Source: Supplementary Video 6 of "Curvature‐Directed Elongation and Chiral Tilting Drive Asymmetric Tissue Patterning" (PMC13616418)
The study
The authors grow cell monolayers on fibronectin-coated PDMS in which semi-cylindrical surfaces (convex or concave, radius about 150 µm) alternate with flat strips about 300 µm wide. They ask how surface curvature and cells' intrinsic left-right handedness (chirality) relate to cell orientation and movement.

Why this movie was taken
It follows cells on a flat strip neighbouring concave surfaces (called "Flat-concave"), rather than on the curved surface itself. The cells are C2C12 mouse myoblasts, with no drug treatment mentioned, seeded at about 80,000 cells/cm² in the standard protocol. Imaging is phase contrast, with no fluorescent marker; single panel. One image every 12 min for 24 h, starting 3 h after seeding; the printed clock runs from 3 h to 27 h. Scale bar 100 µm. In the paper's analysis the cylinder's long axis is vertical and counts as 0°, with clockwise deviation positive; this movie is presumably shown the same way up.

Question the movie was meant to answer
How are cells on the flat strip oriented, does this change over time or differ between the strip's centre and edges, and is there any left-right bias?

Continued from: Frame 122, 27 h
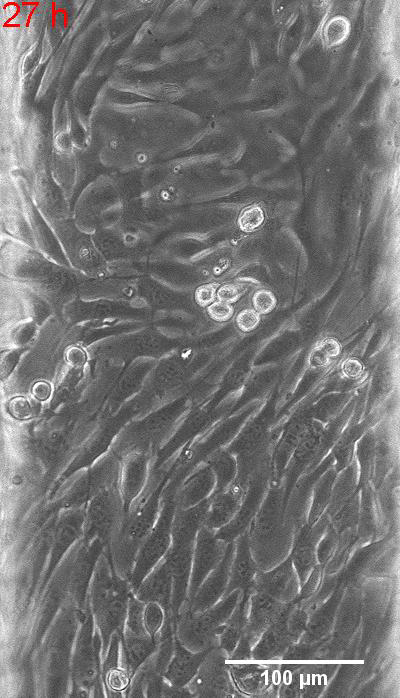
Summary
C2C12 myoblasts orient by combining their own spindle polarity with contact from neighbours, while division keeps replacing cells in the layer. At 3 h the attached cells are loosely spaced, with clockwise, counterclockwise and transverse groups side by side. From 3 to 9 h they migrate, divide and fill gaps, and parallel groups form. Division then pauses as the layer closes at about 10–12 h, and steric packing probably dominates from then on.

By 15–18 h sharp mismatches have smoothed into a gradual turn along the strip: nearly transverse above, clockwise at mid-strip and steeper below. Increasingly frequent divisions from 18 to 27 h do not erase this turn. Mothers round up, often keeping thin tails, and many cleave close to their former long axis. Many daughters flatten into the local direction within about half an hour, including some from misdirected divisions, although others stay round longer. Retained adhesions and neighbour contact probably provide this memory. A few cells seem to die. At 27 h the layer is still dividing and leans clockwise overall.

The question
This movie answers the question in part. Orientation clearly changes, from mixed local groups to one broadly clockwise field: clockwise orientations outnumber counterclockwise ones about 1.5 to one at 3 h, three to one at 12 h and nine to one at 27 h. Centre and edges differ. Right-side cells order first, by 12 h, about 14° clockwise of the axis, and left-side cells become near-axial by about 18–20 h. The centre stays less ordered and more oblique. By 27 h the mean tilt is about 43° clockwise in the centre, 19° on the left and 24° on the right, so axial alignment at the edges weakens late. Border glare hides the outermost cells.

The left-right bias in this field is therefore clockwise and broad, with a transverse upper interior and a near-axial upper-left edge as the main exceptions. Its cause is open. C2C12 sheets on patterned rectangles also lean clockwise, but by only about 9° on average (PMC12677580). In this study's flat strip beside convex surfaces the cells tilt the other way, about 53° counterclockwise at 27 h. Neighbouring curvature could set the sign, or each field may be a chance domain; many strips must be measured.

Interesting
1. Division may preserve tissue orientation. Many mothers cleave along their old axis, and a pair that cleaved about 45° off its mother's axis at 18 h is replaced by aligned cells by 19 h. In epithelial MCF10A cells, retraction fibres guide the spindle and respreading (PMC7614879). I am fairly confident of the pattern here, less so of adhesion memory as its cause. Tracking mother, cleavage and daughter angles, with labelled adhesions and weakened integrin attachment, would test it.

2. Confluence does not stop proliferation here. Almost no cells are rounded from about 10.5 to 12 h and few until 17 h, yet three or four are usually visible at once at 25–26 h. This could reflect partial cell-cycle synchrony after seeding, local mechanical cues or chance. The pause and rise are clear; their cause is not. A FUCCI reporter and spatial statistics against shuffled division times would help.

3. The edges may order the layer without fixing its final angle. Right-side cells align within about 12 h of seeding, then turn from about 12° at 15 h to about 24° by 22–24 h, toward the more oblique centre. Boundary guidance could come first and be partly overridden by the packed interior. My confidence is moderate, because this is one strip with border glare. Strips of different width, and actin perturbation to weaken chirality, would test it.

